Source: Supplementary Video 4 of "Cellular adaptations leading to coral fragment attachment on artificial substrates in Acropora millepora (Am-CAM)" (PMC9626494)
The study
The authors place living fragments of the reef-building coral Acropora millepora against ceramic plugs or clear glass slides in aquaria, and follow tissue and skeleton at the contact by time-lapse light microscopy, electron microscopy and confocal autofluorescence.

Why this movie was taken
It follows the coral-substrate contact point, which the on-screen text places below the polyp; that text also names mesenterial filaments. The contact is probably seen through a glass slide, used because ceramic hides the underside, but this is not stated for this file. It is time-lapse with a portable light microscope; no dye or fluorescent marker is described, so colours come from the specimen and lighting. The first and last frames differ in view and lighting, so the file seems to join more than one clip. The methods give one image every 2 min, played at 15 frames per second; no clock or scale bar is visible in the two frames checked.

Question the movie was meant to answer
What do the mesenterial filaments do at the contact point, and does the tissue there change over time?

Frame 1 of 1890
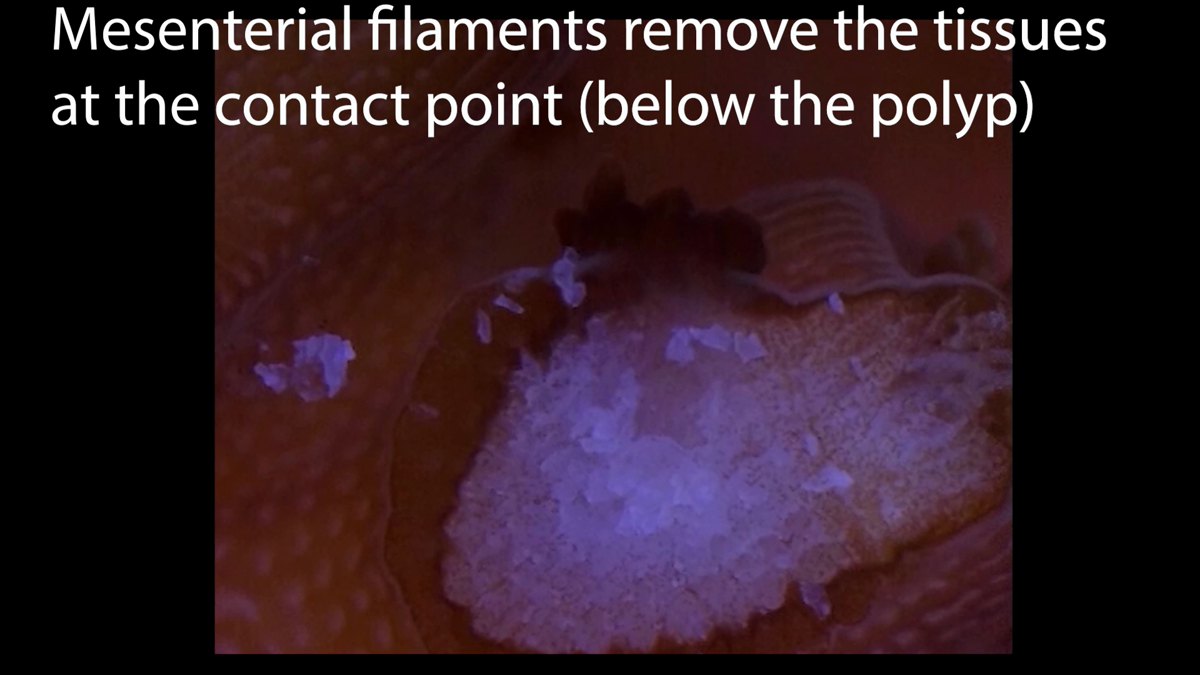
The fragment is pressing its living surface against a hard substrate, the first step toward anchoring itself. *Acropora* tissue is a thin sheet over aragonite skeleton: an outer epidermis, a symbiont-bearing gastrodermis lining the body cavity, and a calicodermis that secretes skeleton. Inside each polyp, mesenteries carry filaments rich in stinging and enzyme-secreting gland cells. Corals normally digest prey with these, but can also push them out through the mouth or body wall to attack competitors. The movie asks whether the coral turns them on its own squeezed tissue, perhaps clearing the way for new tissue and skeleton to meet the substrate.

At this moment the contact zone already differs from its surroundings. Intact tissue around it is densely pigmented, probably mostly by symbiotic algae, whereas the contact patch is pale and granular, suggesting thinned tissue or skeleton showing through. A thin translucent margin borders part of the zone, probably the living tissue edge. The dark lobed body beside it is probably the polyp with contracted tentacles, and the wispy strands at the far end of the patch could be filaments or mucus. Loose pale flakes may be skeletal chips or shed material. The caption announces tissue removal, but one still cannot show it or reveal what made the patch pale.

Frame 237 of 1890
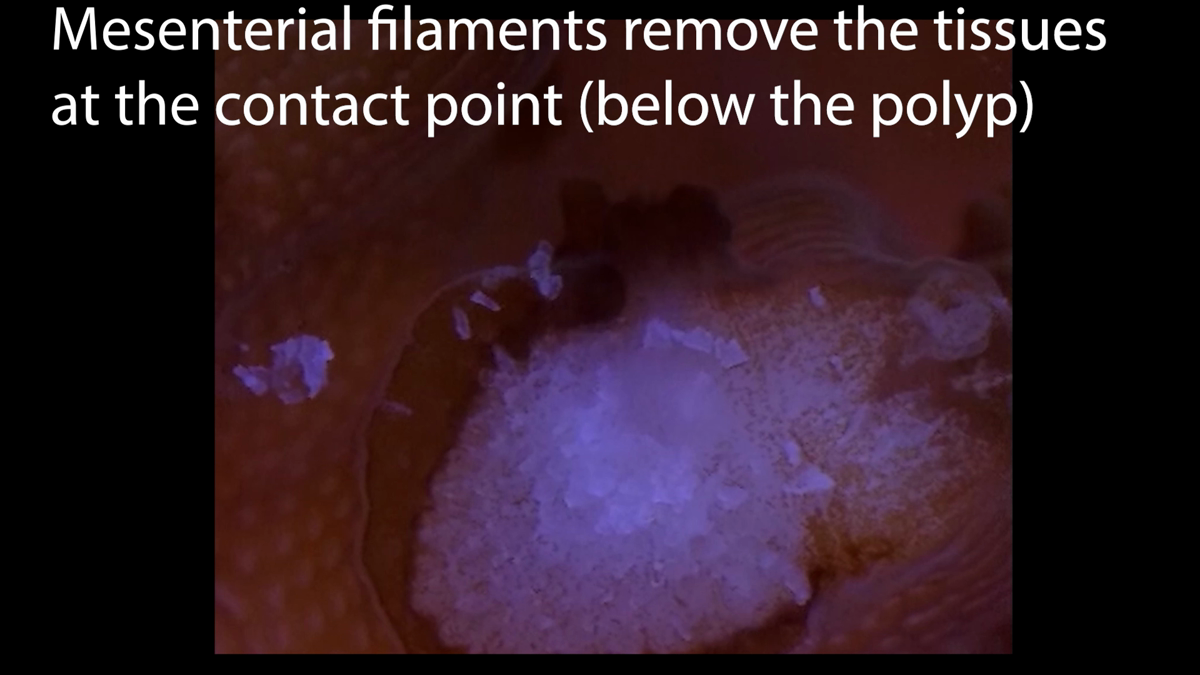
The coral has filaments working at the far end of the contact zone, and the pigmented border is drawing back on the opposite side. A pale, translucent mass coils and shifts at the far end for about the first 150 frames, withdraws, then returns as a coil by the end, which favours a mesenterial filament over the mucus I allowed for earlier. A few ragged strands beneath it never move and are probably skeleton or fixed tissue. Brownish tissue shows where the mass withdrew, so it was probably uncovered rather than gained. A blurred pale body on tissue well away from the patch appeared too briefly to call a filament.

Along the margin opposite the polyp, a soft pale mass lingered and shifted. The dark tissue drew back slightly there, so a flake once surrounded by it now borders pale granular surface. Filament enzymes probably loosen and digest cells at such edges, but the sheet's outer margin also crept outward, so sliding or spreading could look the same, and neither contact nor digestion is resolved.

A tan notch in the crystalline centre faded to pale within about 120 frames, perhaps as tissue thinned or swelled over it. The polyp is active, lengthening and shortening its tentacles, and it ends bent toward the patch.

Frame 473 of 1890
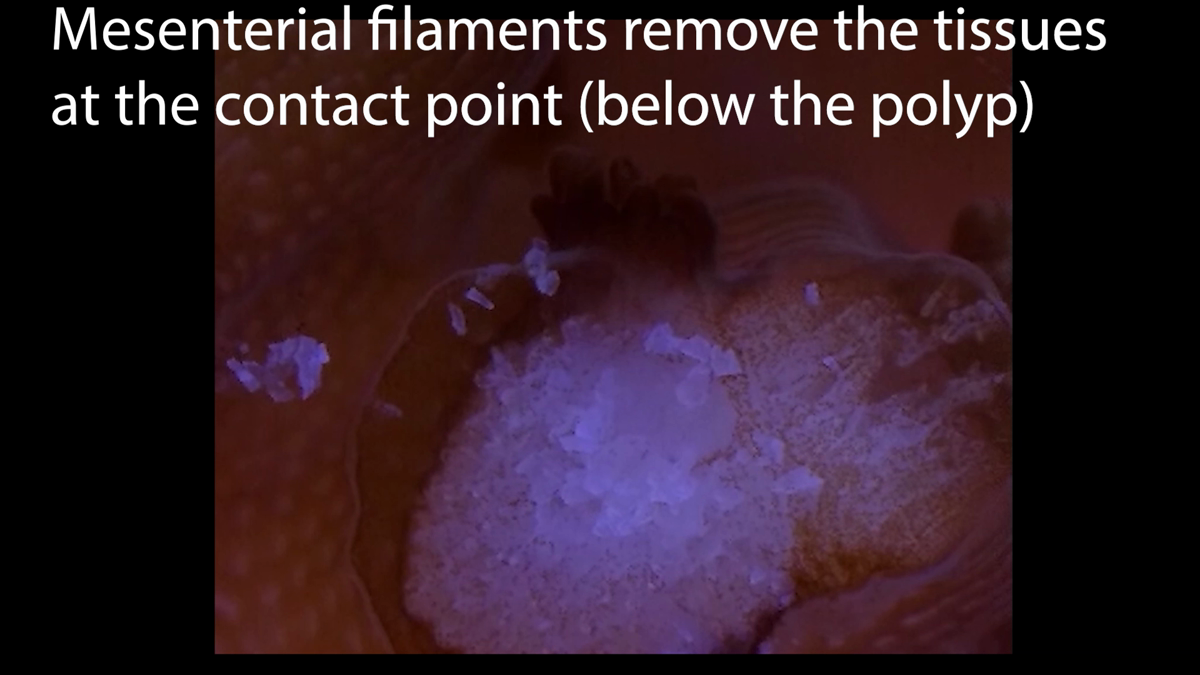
The coral briefly pushes the tissue around the contact outward and then lets it back, so the cleared zone shows no lasting gain. From about frame 375, the pigmented border away from the far end and the translucent margin beyond it moved out together, locally by about 4–6% of the crystalline area's width within some 30 frames, and had nearly returned by the end. The neighbouring flakes stayed put, so camera drift does not explain it. The polyp was bent over the patch at the time, so its contraction may have pushed body fluid into the surrounding sheet, though a slight tilt of the tissue could look similar.

Filaments visited in short bouts. The coil at the far end withdrew, uncovering the fixed strands and pigmented tissue, and pale masses returned there near frames 340 and 380. A translucent mass came and went at the patch edge beside the polyp. Such visits fit muscular mesenteries, with any digestion happening in bouts. Smooth oval and heart-shaped bodies seen once beside the polyp are more likely passing animals than filaments.

Inside the patch, a smooth area beneath the polyp-side flakes gained a rounded outline, and brown specks line up along its edge. They are probably symbionts or tissue remnants gathered at the edge of a thin film, though algae settling on bare skeleton could look similar.

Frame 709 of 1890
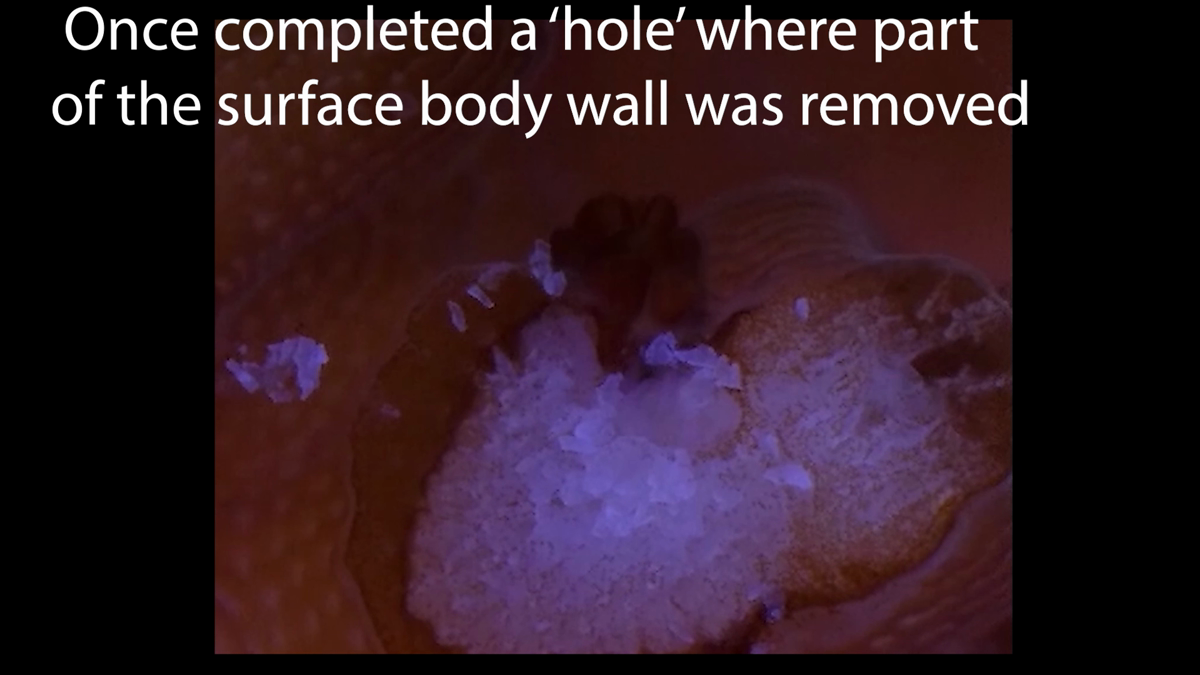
The coral returns filaments to the far end for its most sustained bout since the start, while the opening in its body wall gains a sharper edge. After a quiet beginning, translucent strands spread there from about frame 530 and keep shifting, then shrink to a smaller pale mass, leaving dark recesses and the fixed strands exposed. Around the smooth central area the brown specks thicken into a crisp rim, and the stippled zone's edge toward the polyp darkens too. The caption calls this a completed "hole" in the surface body wall. The frames fit that, but they show a better-defined edge more than a large advance, and cannot show which tissue layers are gone. The stippled film may be remaining deeper tissue or bare skeleton.

Beneath the polyp, the contact stays active. A pale strand reached the patch edge, and soft pale lobes later lay there, probably filaments or swollen tissue. The polyp bent toward the patch, drew back, then bent again, pushing dark tissue between a lobe and the nearby flake. Since the first bend reversed, this is probably muscular movement rather than regrowth. The pigmented border on the opposite side hardly moved, so these bends brought no outward push like the last one. The remaining tissue looks contractile, with no sign yet of the hole closing.

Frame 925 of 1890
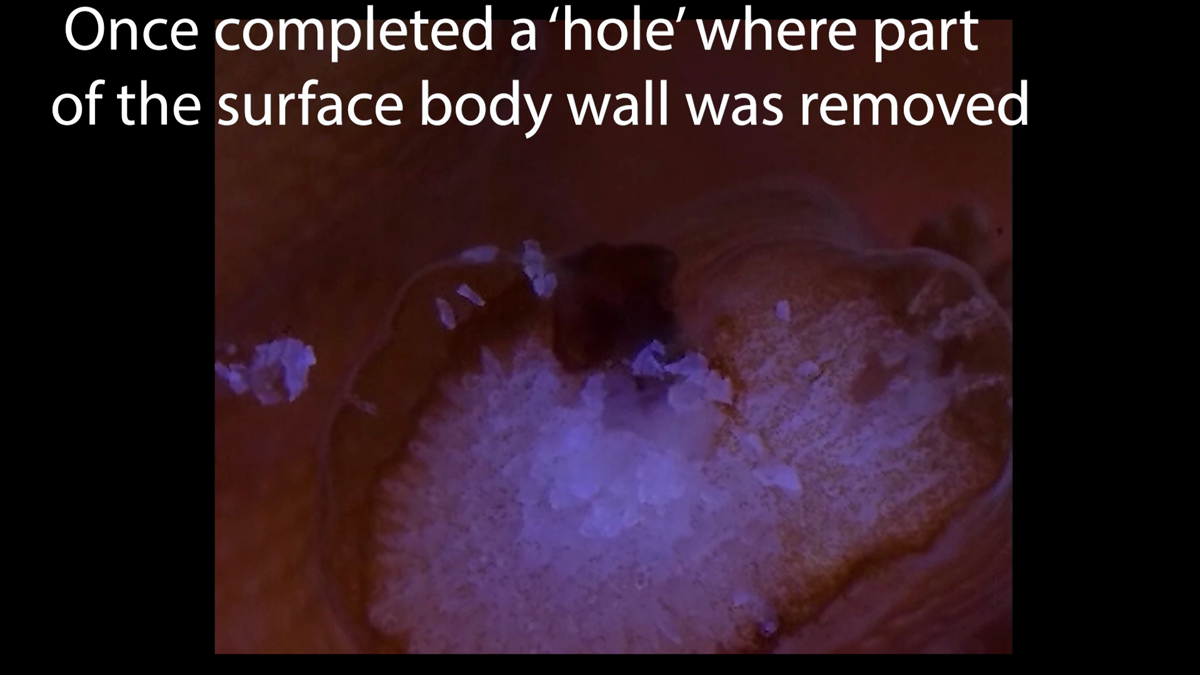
The coral pushes the tissue around the contact outward again, late in this interval. From about frame 893, the pale granular area away from the far end moves out, locally by about 4% of the crystalline area's width, with a frayed, radially streaked edge, and the pigmented band and translucent margin travel with it. The nearby flakes stay still, so drift does not explain this. A similar outward move near frame 400 ran back within about 100 frames, so this is probably another reversible swelling or contraction rather than lasting spread, although it has not reversed by the last frame. Both moves came while the polyp was bent onto the contact, but other bends passed without one, so bending alone is not enough. Slight tilting of the tissue could look similar, and further digestion is not shown.

The far end stays active: pale strands come and go there, and a brown patch remains among the stippling, perhaps pigmented tissue exposed or displaced by them.

The polyp extended its tentacles for much of the interval, then contracted and bent onto the contact near frame 880. The pale lobe on its flank sank early, rose again, then vanished as the polyp came down. The second dark, probably polyp-like body beyond the far margin extended into view again, as it had before, so the surrounding colony tissue is active.

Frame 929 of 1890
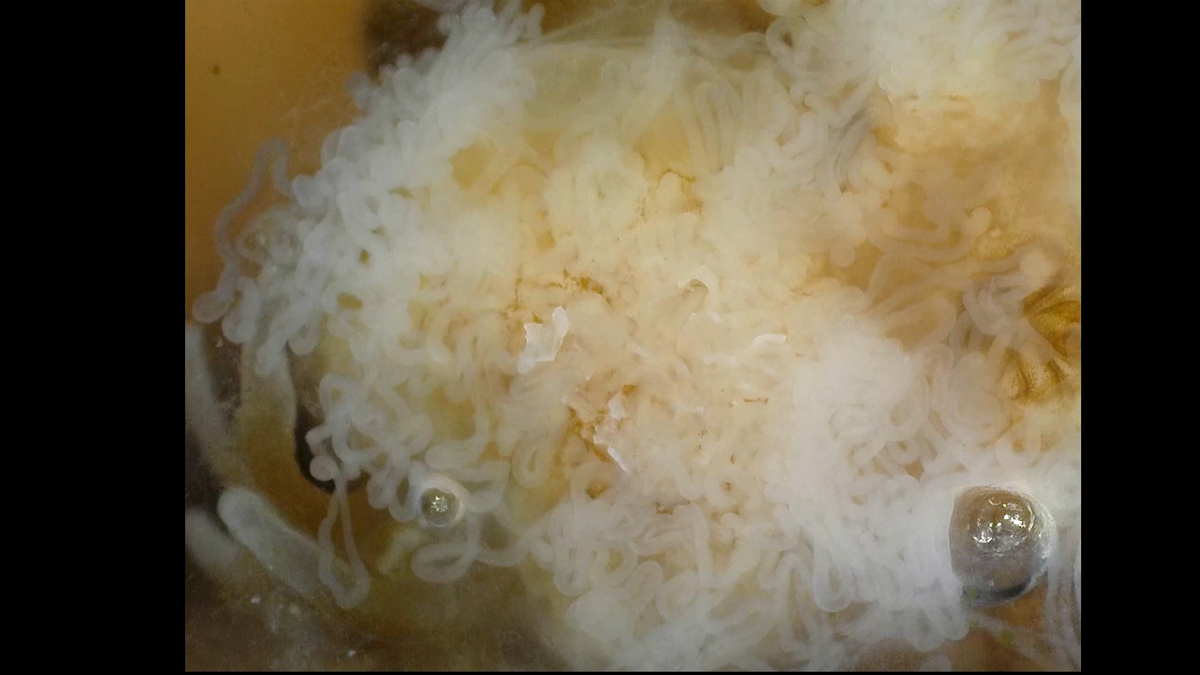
The coral here has turned out mesenterial filaments on a massive scale. The footage cuts to a different view under different lighting, so this is not a burst of growth after the last frame, and whether it shows the same fragment, or an earlier or later stage, is unclear. Pale cords, looped and tightly packed, blanket nearly the whole contact, and some trail past its edge onto pigmented surroundings. Their coiled form supports reading the earlier sparse coils as filaments, probably smaller deployments of the same organ.

Packing this much length against one surface would bring many gland and stinging cells onto it, probably releasing enzymes that digest the squeezed tissue. Ragged brown remnants and pale flakes lie among the loops, which fits broken-down, symbiont-bearing tissue and exposed skeletal chips, though digestion itself is not visible. A general stress response to handling or pressure could also expel filaments. A smooth, finger-like lobe at the margin is probably a tentacle.

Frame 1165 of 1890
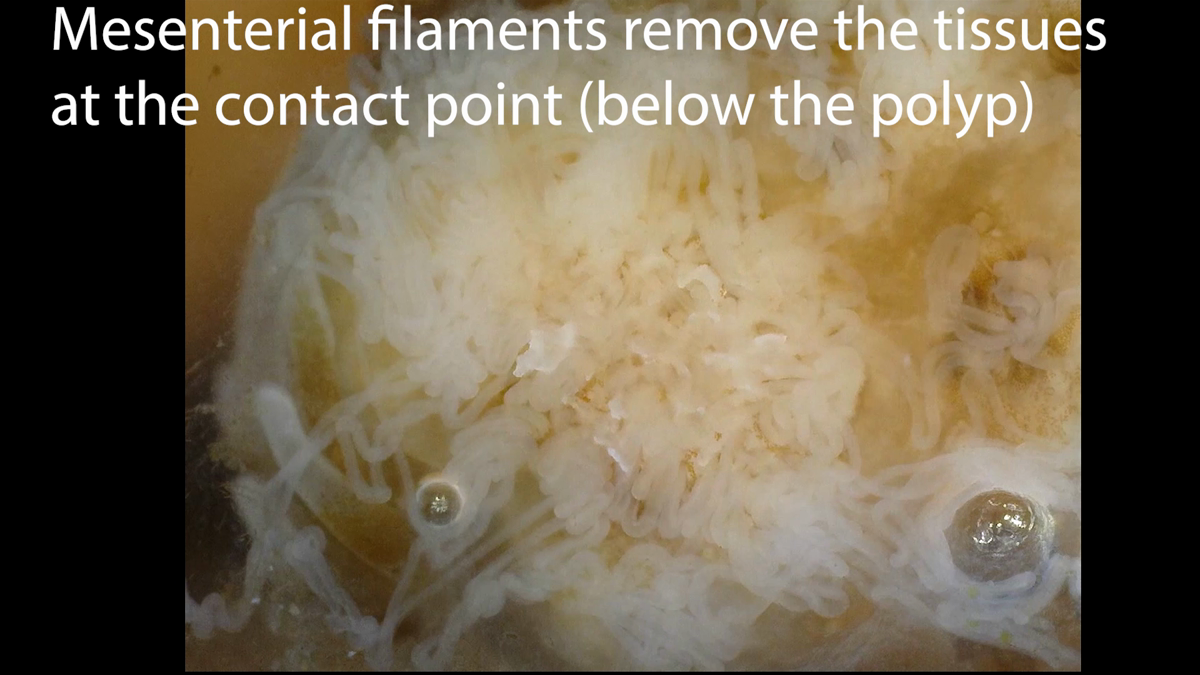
The coral keeps its filaments on the contact but redistributes them, concentrating them at the centre while the flanks thin out. Cords at the outer rim re-coil from one moment to the next, and only late does much of that mass clear, uncovering pigmented tissue behind a translucent margin. Beside it, several cords are drawn into straight strands, as expected if mesenteries are hauling or extending them. The opposite flank also clears, though loops still gather over a dark, probably polyp-like spot, where radial pigmented folds showed through early on.

The central flakes barely move while filaments slide around them, which supports attached skeleton more than loose debris. Brown remnants among the loops come and go: more show by about frame 1000, then they return to roughly their starting extent, while a branched remnant beside the largest flake is covered. Shifting cords therefore probably hide and reveal them, and this interval does not show symbiont-bearing tissue being lost. The uncovered flank stays pigmented, so filament contact does not by itself strip tissue everywhere. A smooth, tentacle-like finger bends and extends along the rim, showing that the neighbouring tissue remains responsive.

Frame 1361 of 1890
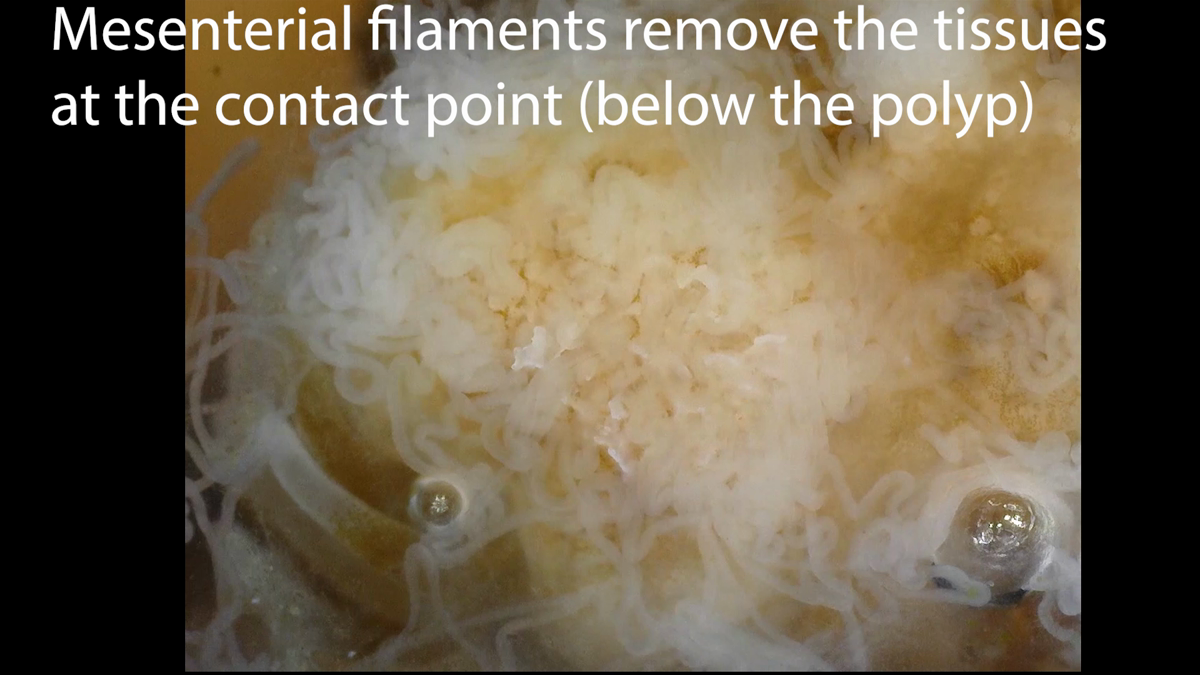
The coral is still working the contact with its filaments, but in shifting bouts rather than one steady sweep. Cords flooded back over the pigmented rim that had just cleared, then drew off again, and a few now reach as thin loops past the margin. The rim tissue stays pigmented through these repeated visits, and its tentacle-like finger remains intact and lengthens, so brief contact causes no visible loss there. Prolonged packing, pressure from the substrate or local damage may be needed for removal.

In the central mass, the loops loosened on the rim side of the flakes, opening a yellowish patch and then brown seams between rounded lobes. Brown material reappears where cords had hidden it, so its changes here report cover more than removal. The largest flake stays in place but looks narrower, probably partly covered by filaments.

On the opposite flank, pale lobes briefly stood out in a radial, flower-like ring over the dark spot, strengthening the polyp reading, before loose cords obscured it again. Whether they are tentacles or filaments emerging from its mouth is unresolved.

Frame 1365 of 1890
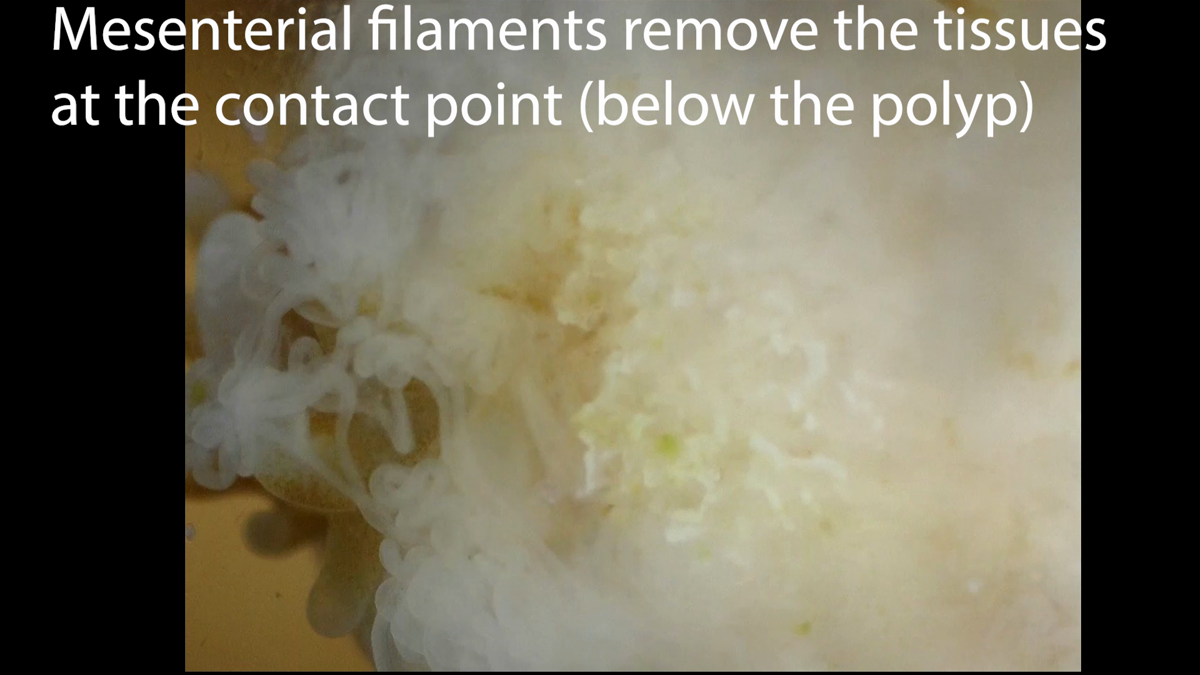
The coral again has filaments out in bulk, but the footage has cut to another view, so the sudden difference is not a response within the last few frames. Whether this is the same fragment, or a later stage, is unclear. If it is a different contact, mass deployment looks like a repeatable reaction rather than one fragment's accident, although shared handling stress could still cause it.

Pale cords pile up around the contact and spill past the tissue edge in bundles and loose loops. Beneath them, a rounded, pigmented lobe keeps a smooth outline and translucent rim, so tissue outside the tightest contact again appears intact. The blunt knobs beyond it are probably tentacles.

At the centre, branching pale ridges with little brown pigment suggest skeleton stripped of much of its symbiont-bearing tissue, though filaments or mucus could mask what remains. Small green specks there may be algae. Removal itself is not seen here.

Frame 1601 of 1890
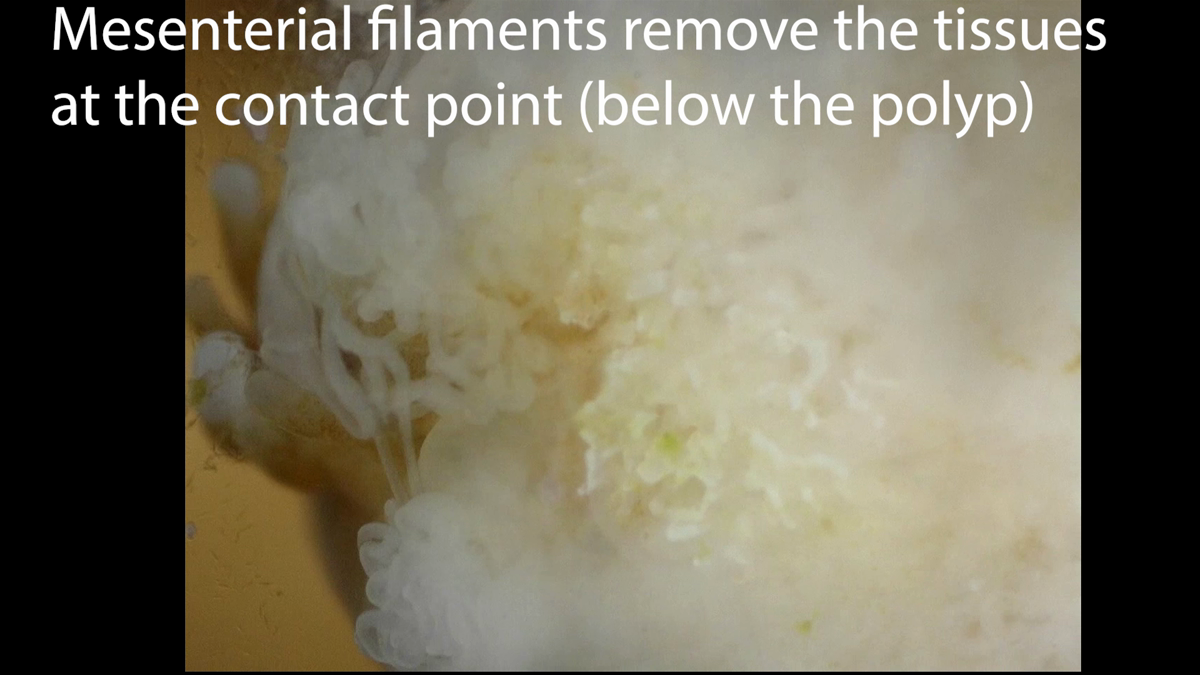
The coral keeps its filaments out throughout this interval but shifts where they work, while the stripped centre hardly changes. At the tissue edge, cords reached past the margin as long, wandering loops, were drawn into bundles, re-coiled, then largely pulled back from the outermost rim. Several now run straight and parallel between two coiled masses, suggesting tension from mesenterial muscle, although ciliary gliding or adhesion to the surface could also stretch them.

Withdrawal uncovers pigmented tissue and tentacle-like projections, so the rim again outlasts heavy filament traffic. The pigmented lobe I described there changed shape as cords crossed it, so it is probably soft, contractile polyp tissue.

The branching ridges and their green speck stay fixed, supporting attached skeleton with algae on or in it. Brown tissue beside them persists, now partly covered by coils, so continued removal is not demonstrated. Fine particles near the rim could be shed tissue or mucus-bound debris, but their origin is unclear.

